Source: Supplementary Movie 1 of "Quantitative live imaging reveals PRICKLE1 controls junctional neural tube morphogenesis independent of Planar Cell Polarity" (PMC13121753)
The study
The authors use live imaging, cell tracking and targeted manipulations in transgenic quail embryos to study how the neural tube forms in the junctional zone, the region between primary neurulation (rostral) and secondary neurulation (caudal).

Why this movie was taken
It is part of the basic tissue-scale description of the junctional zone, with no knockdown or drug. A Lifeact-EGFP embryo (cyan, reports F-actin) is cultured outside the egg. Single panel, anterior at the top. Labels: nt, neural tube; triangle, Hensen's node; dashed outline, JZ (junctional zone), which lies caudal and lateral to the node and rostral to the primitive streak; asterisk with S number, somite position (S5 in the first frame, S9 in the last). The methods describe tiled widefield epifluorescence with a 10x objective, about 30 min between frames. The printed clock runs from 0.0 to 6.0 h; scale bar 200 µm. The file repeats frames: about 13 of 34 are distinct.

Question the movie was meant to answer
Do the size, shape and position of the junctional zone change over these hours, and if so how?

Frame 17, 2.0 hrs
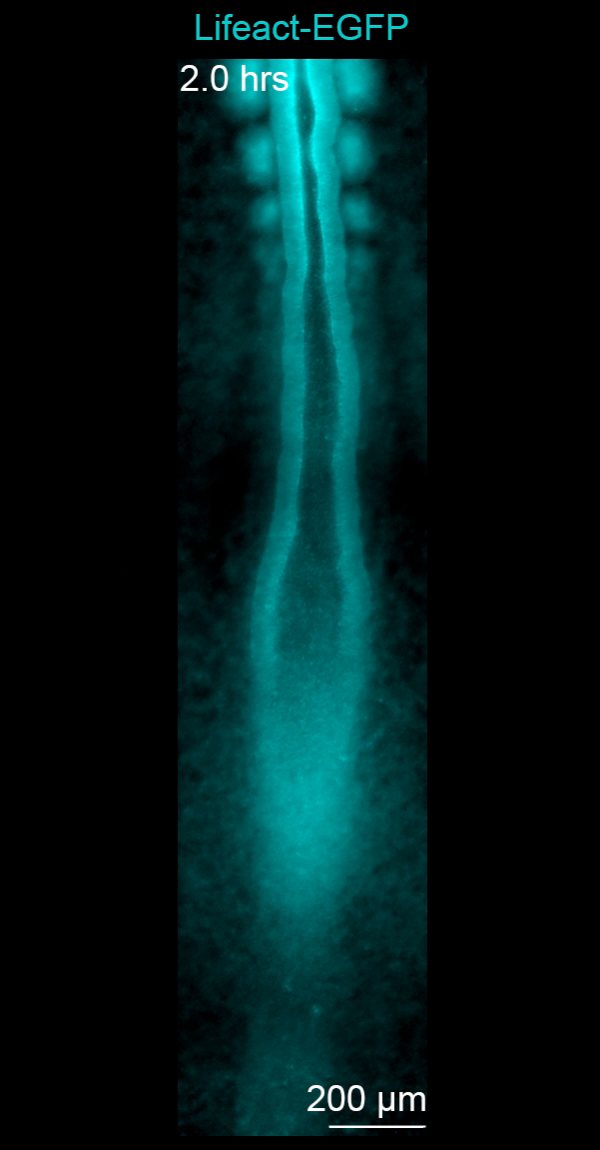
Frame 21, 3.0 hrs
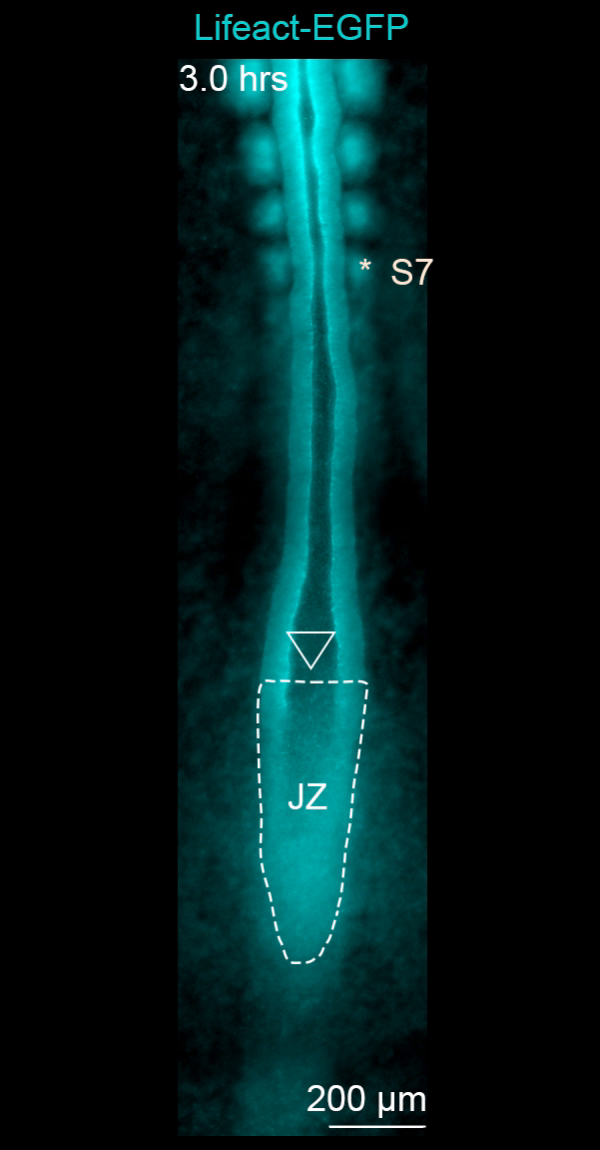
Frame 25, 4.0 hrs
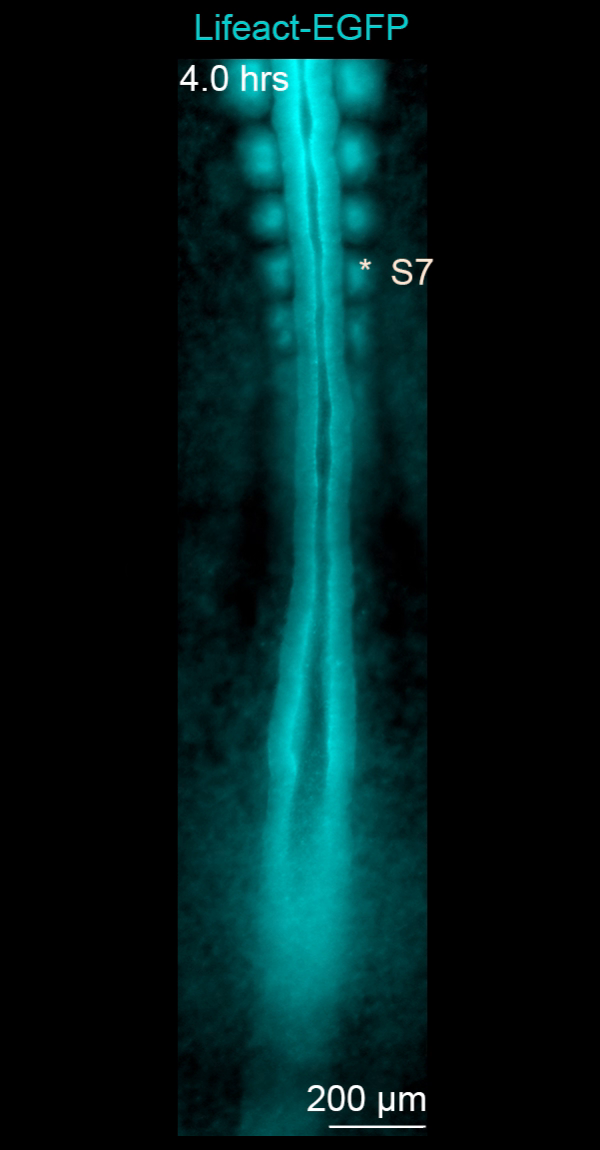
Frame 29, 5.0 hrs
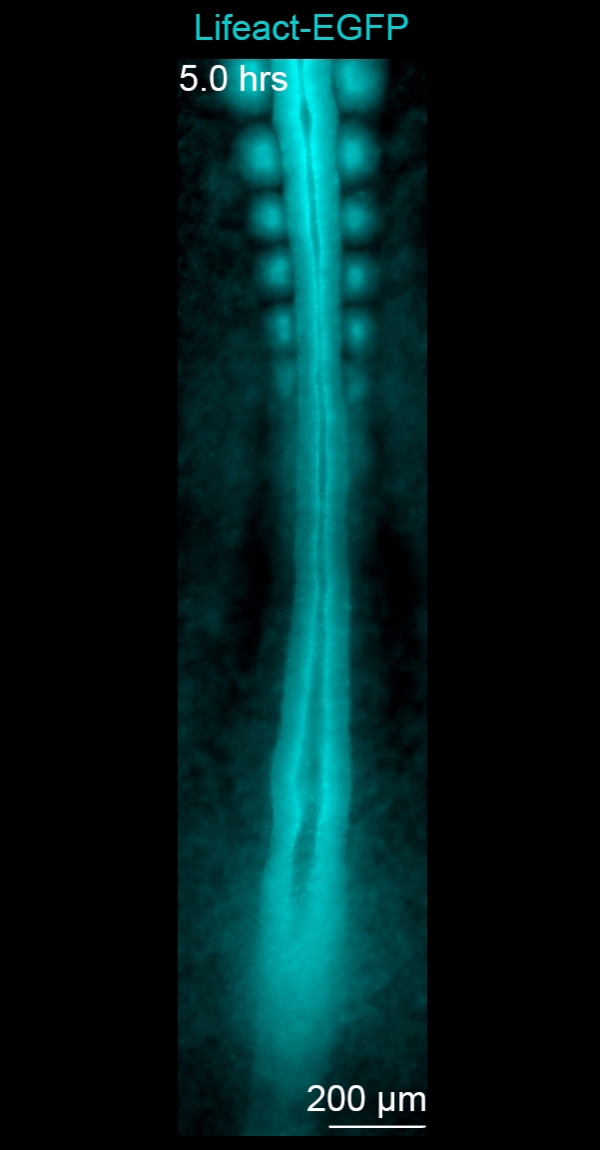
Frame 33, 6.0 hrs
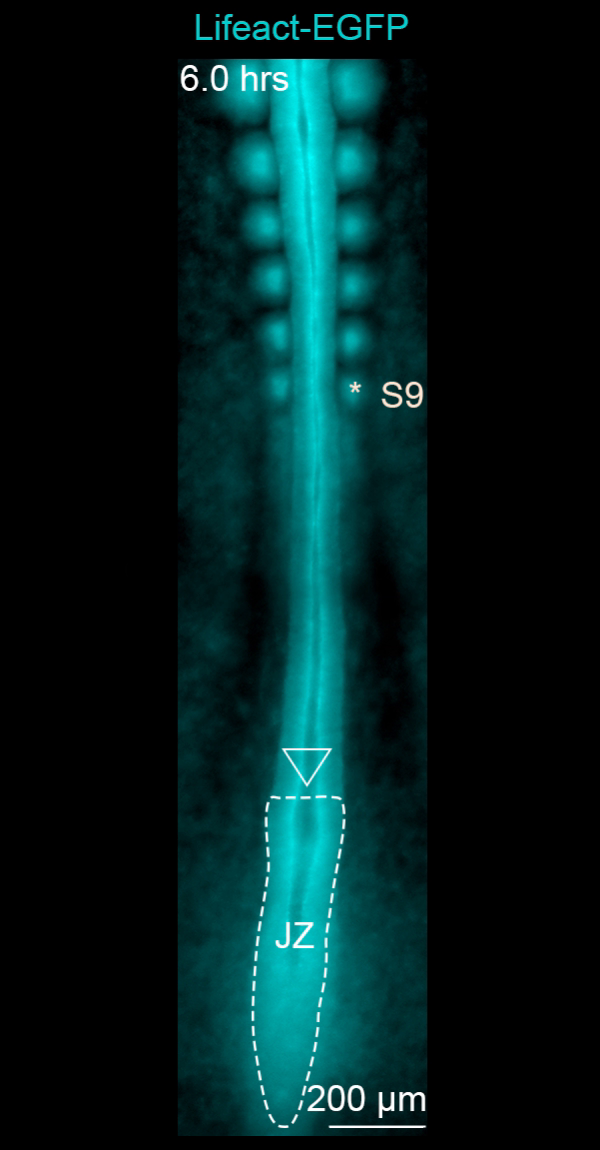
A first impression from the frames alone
The walls come closer behind the node than at node level, leaving an open pocket at the zone's front. Seen: from about 4.5-5.0 h the two F-actin walls become narrowly apposed inside the rostral zone, with a wider gap just ahead of them. At 6.0 h this gap lies around the front of the outlined zone. Established: a simple rostral-to-caudal zipper should always be narrower rostrally. Inference: folding of the junctional zone may start its own apposition site instead of waiting for the primary front, or the node and its attachments may hold the walls apart locally. Apposition seen from above does not show fusion.

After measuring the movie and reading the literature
Neural walls pinch just behind the node
In one quail embryo the two walls of the forming neural tube come closer just behind the node than beside it, but they still lie about 40-80 micrometres apart there, and nothing in the movies shows a second closure site or that the space in front is open.

The tests that would settle this come first: optical sections, a fusion marker, and perturbation of the node. None exists in these files, so any cause is untested.

What is seen, in one embryo: as the junctional zone narrows, the distance between the two F-actin walls rises to a maximum near node level, dips behind it, then rises again. At 5.0 h the series is 70, 55, 75 µm, and the dip is 9-15 µm at 5 of 5 time points from 4 to 6 h. It begins as a kink of the left wall and is shared by both walls by 5.5 h.

Two words of the first reader go too far. The walls are not apposed: at the pinch they are 41-81 µm apart with a valley between, and rostral to the pocket they are closer still. The pocket is not shown to be open. From 4.5 h its floor is smooth, while the slit behind is speckled, and this boundary moves steadily caudally with the pinch just behind it.

I infer ordinary rostral-to-caudal closure over a node-level bulge (about 55%). Against that, the texture boundary exists at 3.5 h with walls wide apart, so it may mark depth and not a roof. The authors outline only a caudal slit as the control neuropore at about 12 somites, but their plotted control area at 9 somites, about 0.09 mm², is too large for such a slit. So the pocket could still be part of the neuropore at this stage.

Repetition is weak. In Movie S3 the one control embryo shows the same order of dark hole, bright band and speckled zone. But its walls widen steadily at 6.5-7.5 h and later dips are only one or two pixels, although the main movie reduced to that pixel size keeps its dip. The knockdown embryo shows no pinch where tracking held. The clear dip is therefore in 1 of 2 embryos without knockdown, and may belong to this embryo (about 17%).

A separate closure site has no contact to support it (about 10%). A local hold by the node is possible and untested (about 15%).

Fig. 1b shows this movie's stills without remark; the passages read give convergence, area or one width. The nearest paper opened describes chick folds meeting at several points with gaps between, then caudal zippering of the neuropore. What is left as new is one measured dip in one quail embryo.

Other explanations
1. The JZ starts its own apposition site (first reader; about 10%). For: walls closer behind the pocket; outer outline waists too; the pocket cannot be shown to be closed. Against: no contact at the pinch in 5 of 5 time points; gap rostral to the pocket narrower still; 0 of 1 control repeats the dip clearly.
2. The node or its attachments hold the walls apart locally (about 15%). For: bulge at row 828 at 6 h, just behind the drawn front of the zone (797); in the S3 control a slight wide spot at rows 304-311 (frame 48: 73 µm against 60-63 rostral and 62-65 caudal). Against: no node marker, no perturbation, and the wide spot is 1-2 pixels.
3. A kinked or tilted left wall particular to this embryo (about 17%). For: left-only at 4-4.5 h; the S3 control widens steadily at 6.5-7.5 h. Against: shared by both walls at 5.5-6 h; total width narrows at 5 h.
4. Stitching seam, drift or display artefact (about 3%). Against: the feature moves caudally roughly with the tissue over 2 h.

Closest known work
PMC13680966 (opened in part) is nearest: live chick spinal neurulation. Folds meet at several 'button' points leaving gaps; the most posterior contact bounds the posterior neuropore, which then zippers caudally. Same: spacing of the folds is uneven along the axis. Differs: more rostral, true contacts with unfused gaps; nothing on a node-level bulge. Left as new: only the measured dip behind the node in one quail embryo.
PMC10617625 (opened, passages): mouse Closure 5, a caudal site that holds the folds together and zippers caudal-to-rostral. Same: a second closure site late in the neuropore. Differs: mouse, caudal extremity; no contact is seen here.
PMC5897727, PMC5846844 (abstracts only): Closure 5.
PMC13121753 (source, passages): overall convergence only.
The wide lozenge around the avian node (sinus rhomboidalis) is textbook anatomy recalled from memory; not tested, as checks returned no paper on this profile.

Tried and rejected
Gap texture as a roof test: the step is present at 3.5 h with wide-open walls, so it cannot separate covered from deep. Authors' 12-somite neuropore outline as proof that the pocket is closed at 9 somites: weakened by the Fig. 1l area at 9 somites. Ridge widths near printed marks at 6 h: given little weight. First S3 tracker was whole-pixel; two runs failed on a script error; a check lost the right ridge in frame 46, discarded. Positive control: the main movie reduced to S3 pixel size still shows the 5 h dip (71 -> 60 -> 76 µm), so a dip that large would be visible in S3. In S3 control the dips are 83 -> 78 -> 94 µm (frame 44) and 73 -> 62 -> 65 (frame 48), 1-2 pixels, so not counted as a clear repeat. Knockdown tracking was shallow and unstable caudally, so 'no pinch' there covers only the tracked part. Implausible block-match shifts (45 and 64 px on the right wall) were ignored. S3 texture was viewed, not measured.

